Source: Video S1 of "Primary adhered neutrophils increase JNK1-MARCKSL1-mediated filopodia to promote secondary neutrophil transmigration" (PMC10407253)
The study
The authors examine how neutrophils leave blood vessels by crossing the endothelium (transendothelial migration), using cultured human umbilical vein endothelial cells (HUVECs) and neutrophils from human blood, and ask what endothelial membrane and signalling do in this process.

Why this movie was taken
It is part of the basic description of endothelial membrane behaviour with neutrophils present. HUVECs, treated with TNFα overnight to mimic inflammation, form a mosaic monolayer expressing the membrane tag CaaX in two colours (green and cyan); the field includes a junction between two HUVECs. Labelled neutrophils (magenta; DiD per the legend, CellTracker Red per the methods) were added on top. Live lattice light-sheet microscopy, shown as one oblique 3D view that looks surface-rendered. Scale bar 5 µm. The methods give about 7.5 s between volumes and the legend 560 s in total, but the printed clock runs only from 0 to about 84 s, so true timing is uncertain.

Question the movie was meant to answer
How do the endothelial surface and the neutrophils behave over time, and does the membrane's shape or activity differ with neutrophil position?

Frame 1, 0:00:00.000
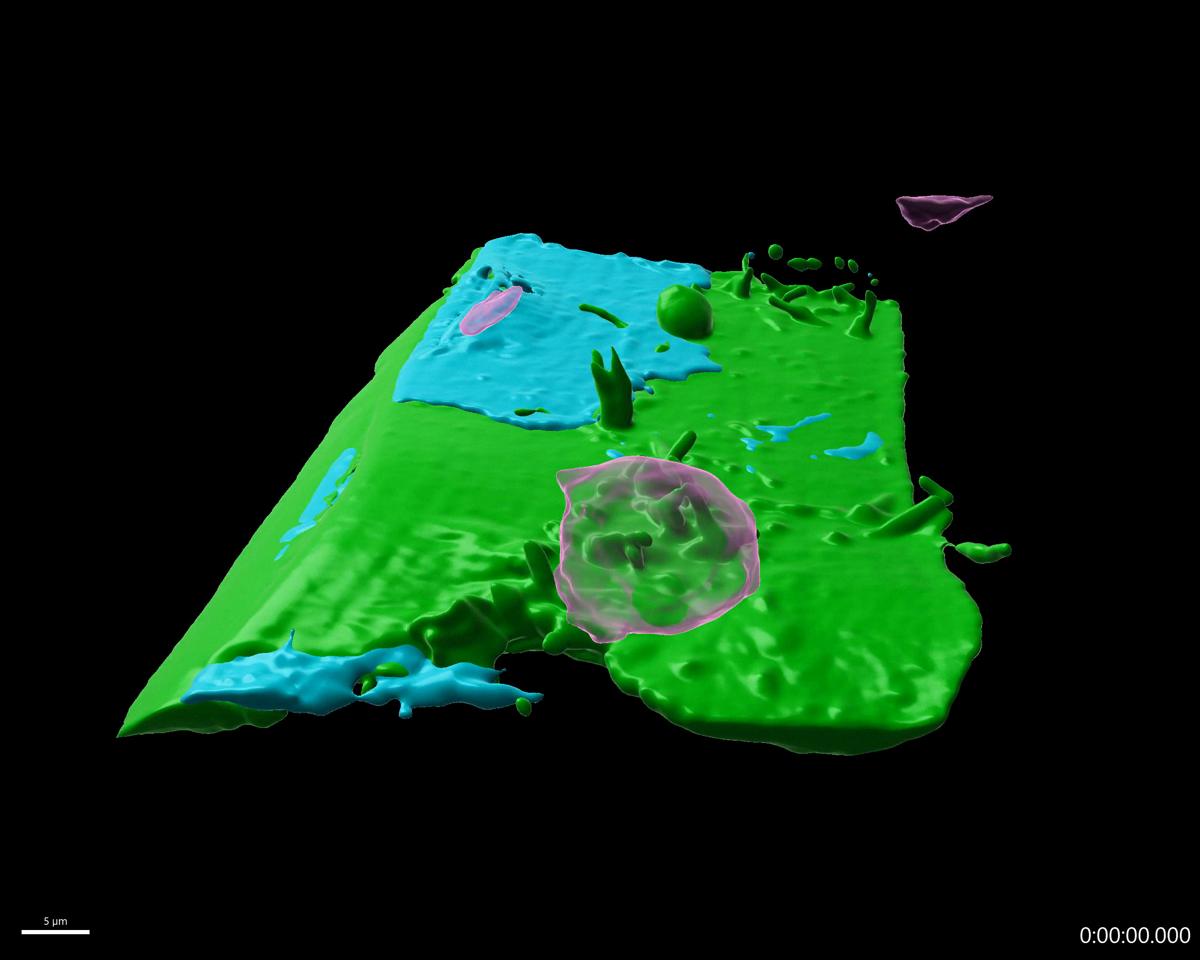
The system is an inflamed vessel lining meeting its first leukocytes. TNFα is known to make endothelial cells display E-selectin, ICAM-1 and VCAM-1. Neutrophils adhere to these through selectin ligands and integrins, crawl, and then cross, usually at a cell-cell junction and sometimes through a cell body. The endothelium takes part too: in other work, actin-driven membrane projections gather around adherent leukocytes. Here the prenylated CaaX tag anchors a fluorescent protein to the inner face of the HUVEC plasma membrane, and its two versions distinguish neighbouring cells. The movie can therefore ask whether endothelial membrane is more active where a neutrophil sits.

At the start, one broad neutrophil, roughly 10–15 µm across, lies beside a gap at the endothelial margin. Through its transparent rendering, the HUVEC membrane appears folded into ridges and stubby fingers, and upright ruffles line the nearby edge. Much of the cell body away from it is smooth. Yet a forked projection several micrometres tall stands at the border with the differently tagged neighbour, and others rise at distant edges, so protrusion is not exclusive to neutrophil contact. A small neutrophil portion lies on that neighbour, and another sits beyond the monolayer's far edge. One view cannot establish whether the large neutrophil is above, within or below the endothelium.

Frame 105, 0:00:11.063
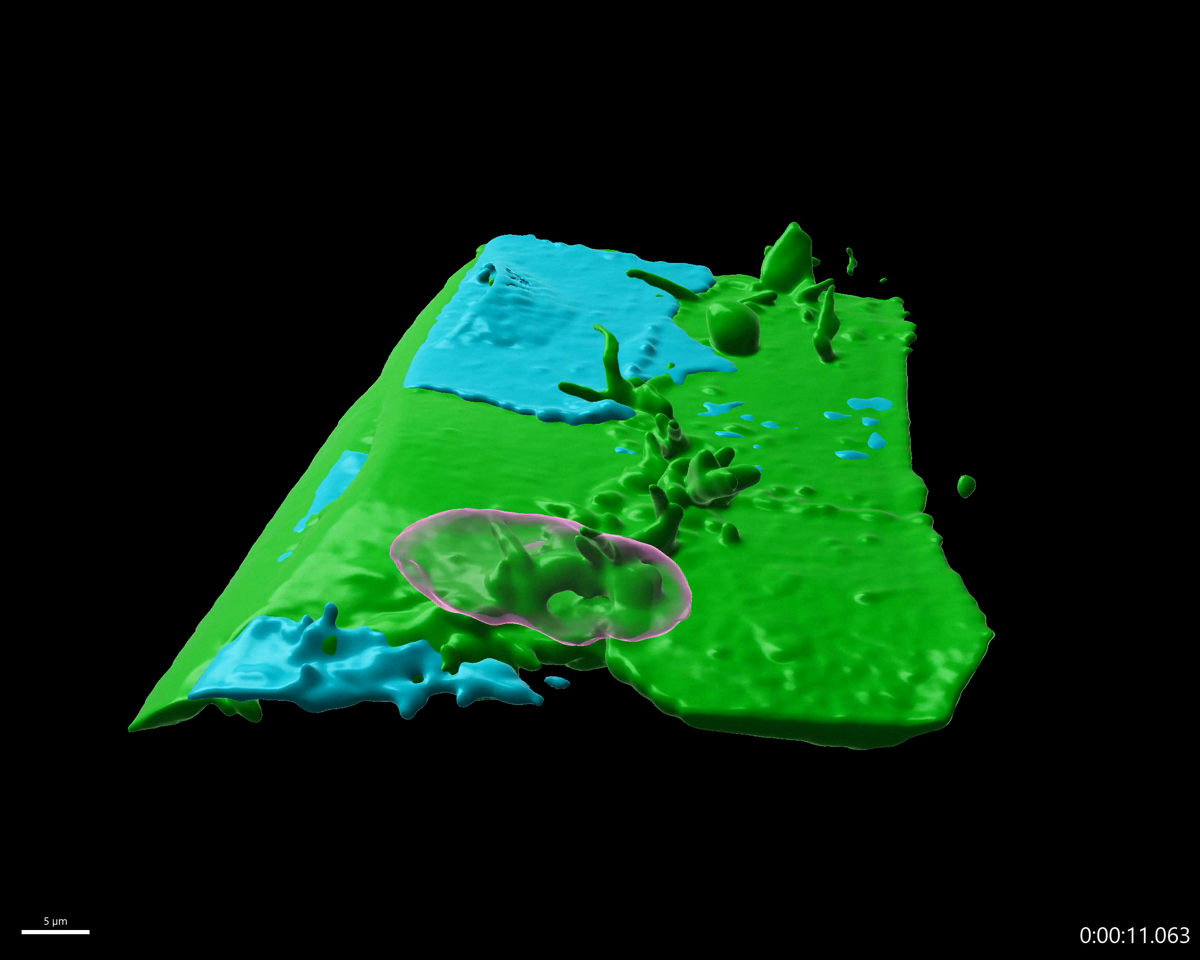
The neutrophil is searching the endothelium rather than heading straight for an exit. It first crawls away from the marginal gap toward the differently tagged neighbour, then reverses, narrows into two lobes joined by a waist, and ends as an elongated body beside the gap. The waist could be a trailing uropod being pulled in or a squeeze through a constriction; this view cannot decide. The return covers roughly 13 µm in 7 clock seconds, implausibly fast for crawling. Spread over the legend's 560 s, it becomes about 16 µm/min, normal for a neutrophil, so the clock probably runs short.

The HUVEC membrane the neutrophil vacated now carries a crowded belt of fingers and folds, while the flat areas to either side stay fairly smooth. Local actin assembly triggered by adhesion could explain this, but the belt may also follow a same-tag junction. A tall projection at the far edge again argues against strict contact dependence. Beneath the neutrophil, thick membrane folds now surround an opening, possibly a pore or just a hollow.

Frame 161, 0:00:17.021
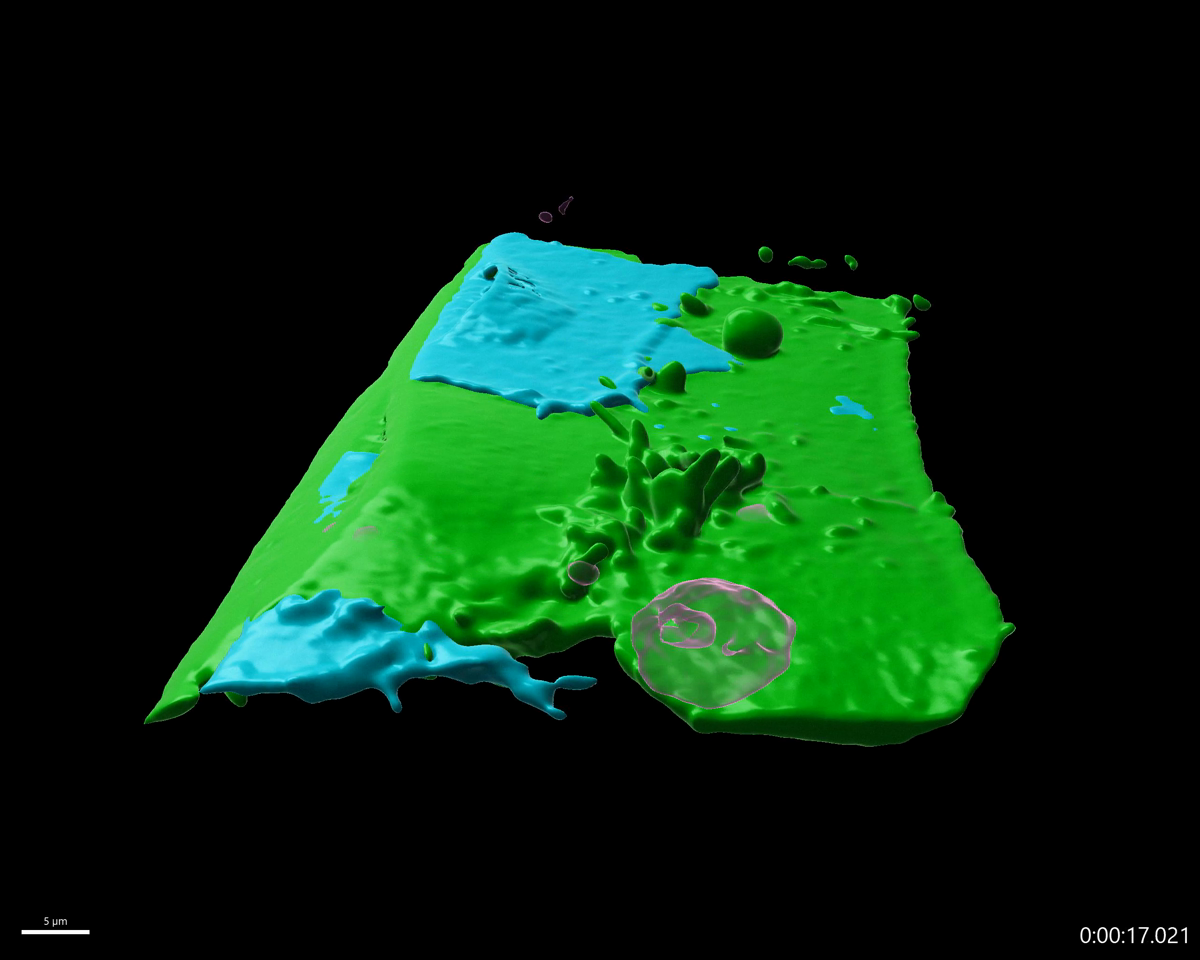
The first neutrophil almost certainly slips beneath the endothelium. The opening widens to about 6 µm while the cell divides across it: one lobe still surrounds the hole, and another already lies flush with the HUVEC surface, spreading away as if seen through thin membrane. This favours the earlier pore reading over a hollow. In the next volume HUVEC folds and fingers crowd the rim and the hole narrows around the last of the lobe; one volume later it is closed, leaving a bead 1–2 µm across, perhaps a trapped tail or shed membrane. The flush patches then shift roughly 7 µm toward the monolayer's side as they fade, so the cell probably crawls on underneath. Detachment would explain neither the divided body nor the moving patches.

The belt of HUVEC fingers does not collapse after this exit; it gathers into taller, denser sheets. The neutrophil below may still be signalling, or this junction may be intrinsically active. Meanwhile the tall projection at the neighbour's border shrinks.

A rounded neutrophil about 12 µm wide then appears across the gap within one volume, most likely a new arrival, not yet polarised. The endothelium under it is still fairly smooth, so brief contact alone has not raised protrusions.

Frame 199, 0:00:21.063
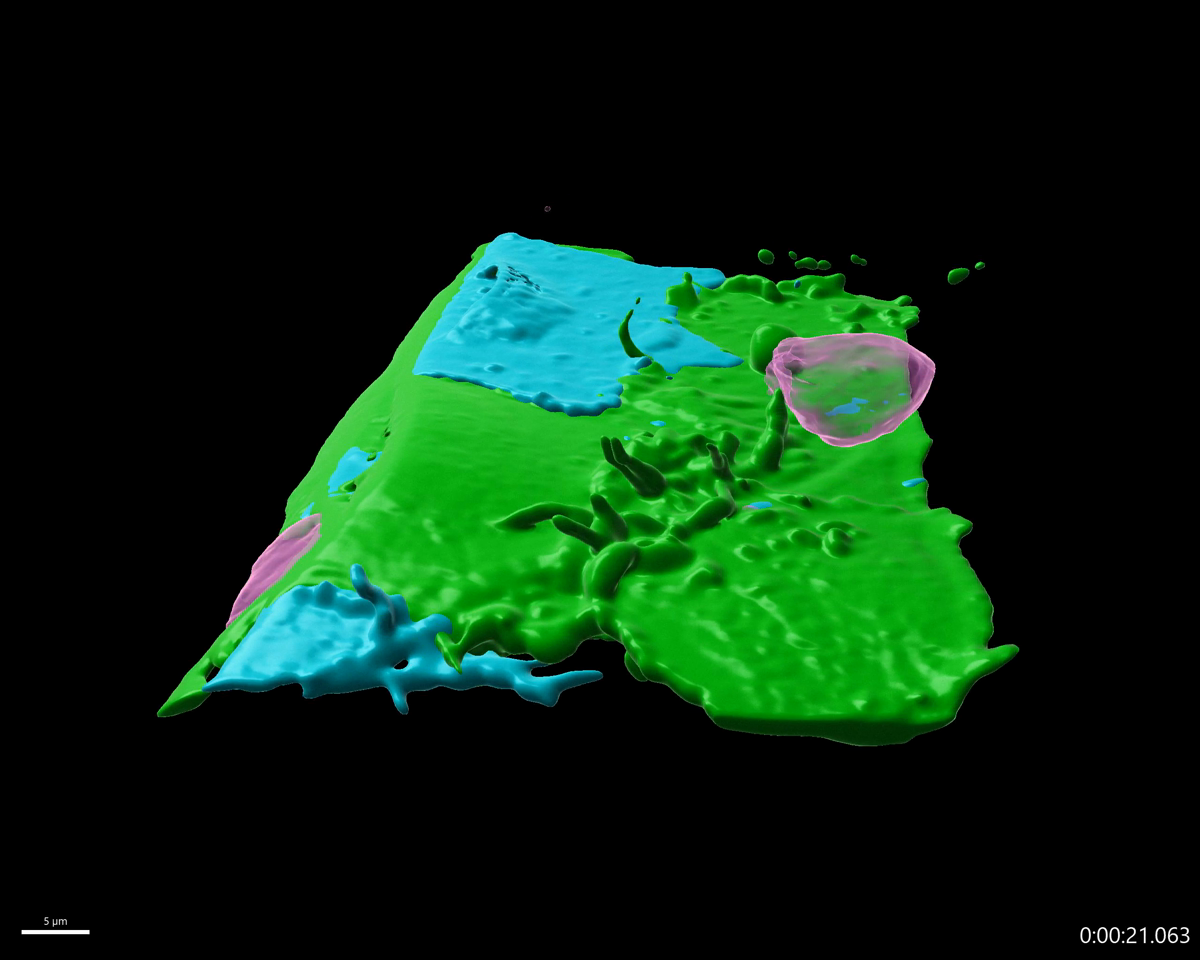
The second neutrophil is loosely attached and moving quickly. It skirts the finger belt and reaches a spherical endothelial bleb about 18 µm away in this foreshortened view, changing from round to wedge-shaped. Even on the legend's timescale that is about 40 µm/min or more, faster than typical crawling, so it probably rolled or drifted; its height above the surface is uncertain. The HUVEC membrane it left stays nearly flat, again showing that brief proximity does not raise protrusions.

The belt remains active with no neutrophil visibly on top. Its dense sheets separate into long, bent fingers within a few volumes, consistent with rapid actin turnover, and the neutrophil bead disappears among them. The projection at the neighbour's border regrows. A persistently active junction fits this, though lingering signals from the first passage could contribute.

The first neutrophil is probably emerging at the monolayer's side after crawling underneath. Its faint flush patches reach that side volume by volume and join into a flat profile 7–8 µm across, where the edge of the imaged volume seems to slice the cell. This continuity makes a different cell less likely and strengthens the case that it crossed.

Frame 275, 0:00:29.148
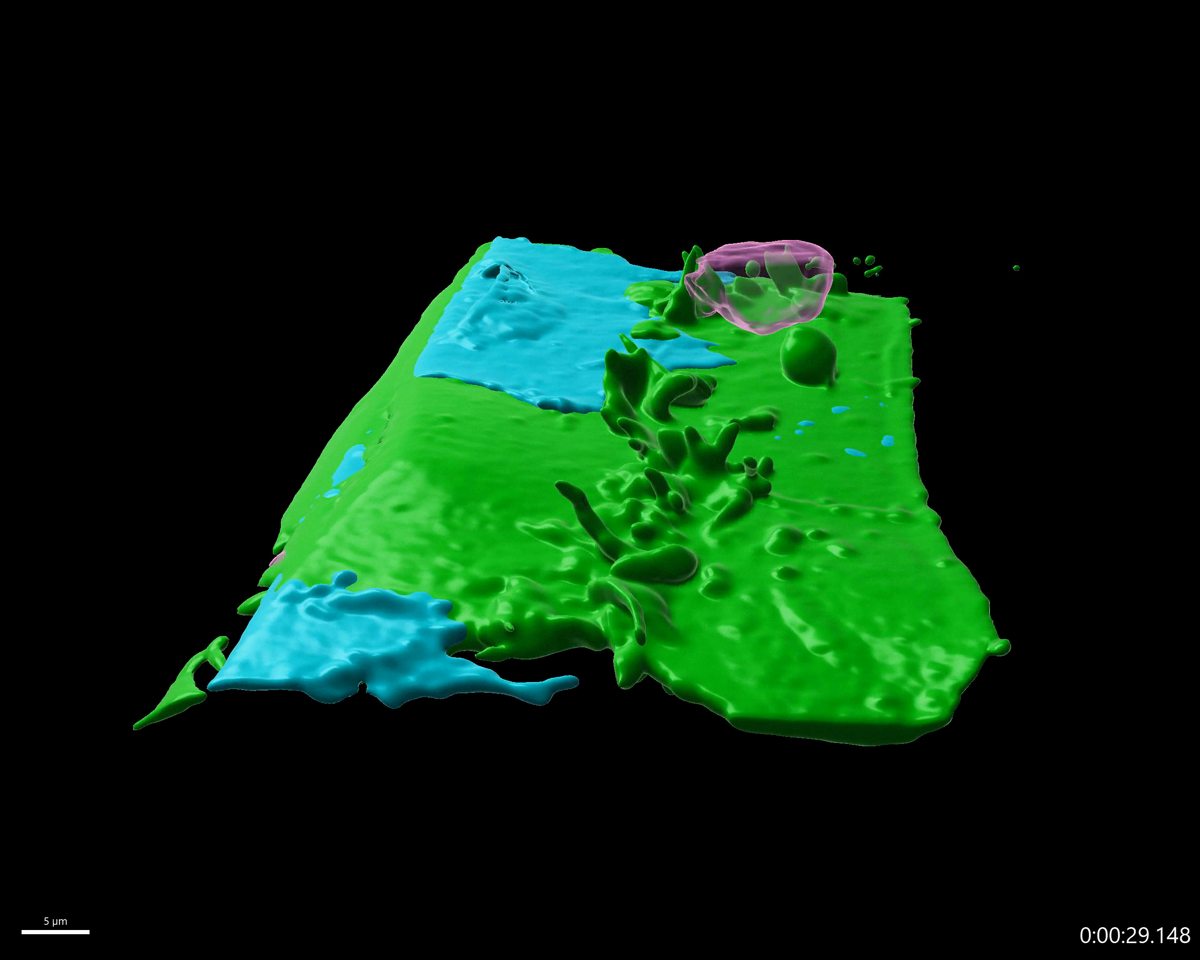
The second neutrophil now seems to be gripping and crawling. It passes the bleb to the monolayer's far edge, slows, then turns toward the differently tagged neighbour with an irregular front, perhaps a lamellipod or membrane draped over HUVEC fingers. Those fingers show through its body, but others stand beside it near the border, so contact need not have raised them. The membrane it left stays smooth apart from the bleb, which persists uncovered.

The finger belt spreads without a visible neutrophil on top. New projections rise at the neighbour's corner and merge into tall sheets, so the belt now runs from the gap almost to that border. The neighbour's exposed surface shrinks at the same time, partly behind these sheets and perhaps because the belt cell is advancing over it. This strengthens the junction explanation, although a hidden neutrophil could contribute. Within the belt, one broad sheet narrows to a finger and an isolated spike vanishes, consistent with continual actin assembly and collapse.

The flat neutrophil profile at the side, probably the first cell, shrinks to a trace as it slips from the visible face. A small neutrophil portion also appears briefly beyond the opposite side.

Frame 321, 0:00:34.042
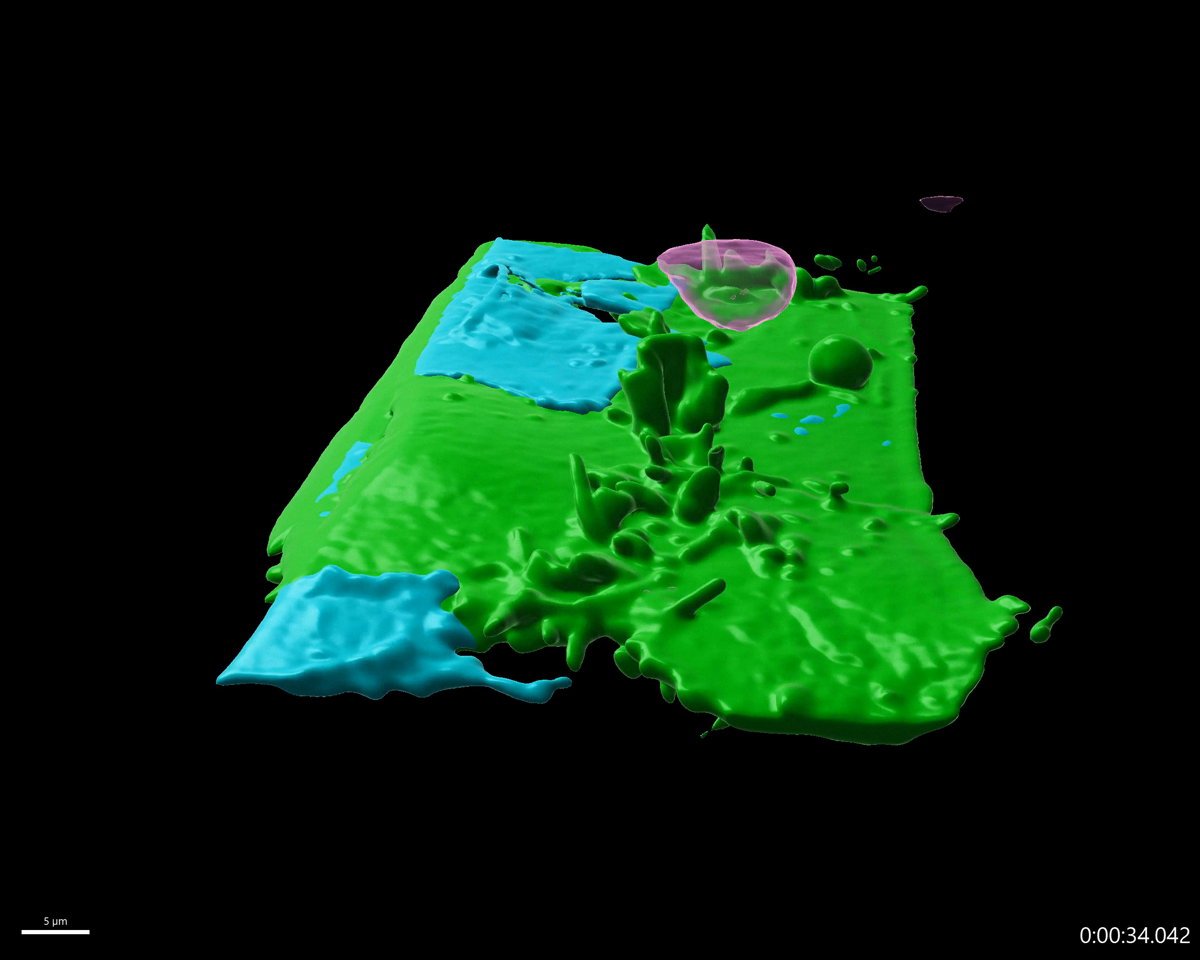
The second neutrophil has probably shifted from searching to holding its ground. It drifts only 2–3 µm toward the neighbour's border and rounds up, losing its irregular front, while HUVEC fingers still show through its body. Beside it, a slit opens in the neighbour's membrane and persists, exposing the other-tagged HUVEC within it. This may be a border loosening where two cells overlap, a known exit type, though a very thin lamella dropping below the surface threshold would look similar. The neutrophil has not entered it.

The finger belt intensifies without a visible neutrophil on top. Near the neighbour's corner, separate sheets merge into a folded wall roughly 7 µm tall, and a blade extends from it toward the bleb. Such broad sheets suggest branched-actin ruffling, although actin is unlabelled.

A flat neutrophil profile swells again farther along the monolayer's side, then vanishes. It lies about 9 µm from the earlier trace, a distance the first cell could have crawled underneath in this time, so it may be the same cell still migrating. Another neutrophil fragment appears beyond the far edge.

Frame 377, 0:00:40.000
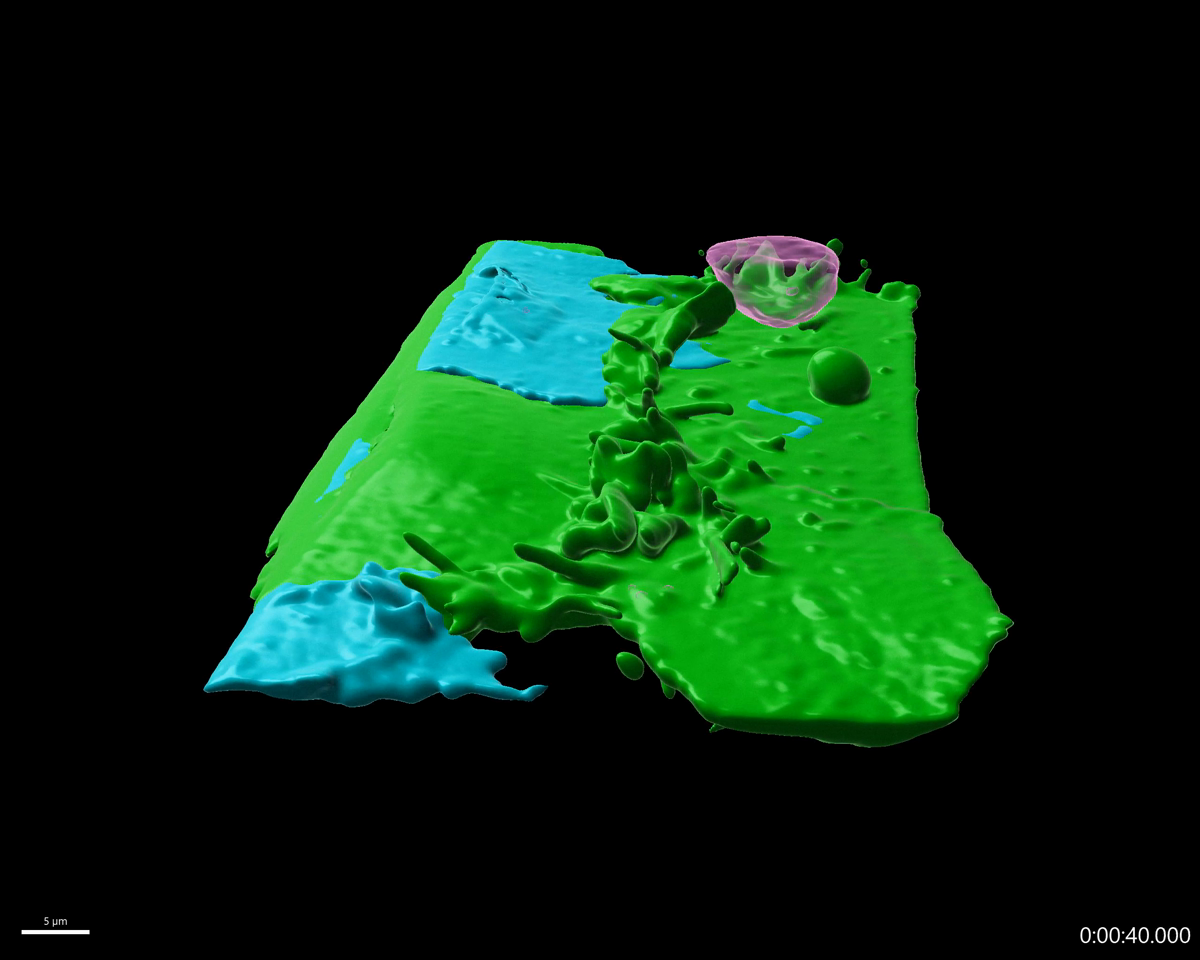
The second neutrophil is still probing, not committing to an exit. It shifts about 3 µm away from the neighbour's border, then stays put and rounded, with HUVEC fingers showing through its body. The slit in the neighbour's membrane closes and a sheet of the other-tagged HUVEC now lies over that edge, so my exit-site reading is weaker: this was probably a brief retraction or thin lamella that recovered, not a used gap.

The folded HUVEC wall splits into leaves and collapses into small lobes, while a bent sheet arches from the border toward the neutrophil. It could be reaching for the leukocyte, or may simply meet it. Meanwhile new sheets rise mid-belt and long fingers extend near the gap, far from any visible neutrophil. The differently tagged HUVEC there also ruffles. Activity thus moves along the belt rather than staying at one tall structure, as recurring actin assembly and disassembly at a junction would produce; hidden neutrophils remain possible.

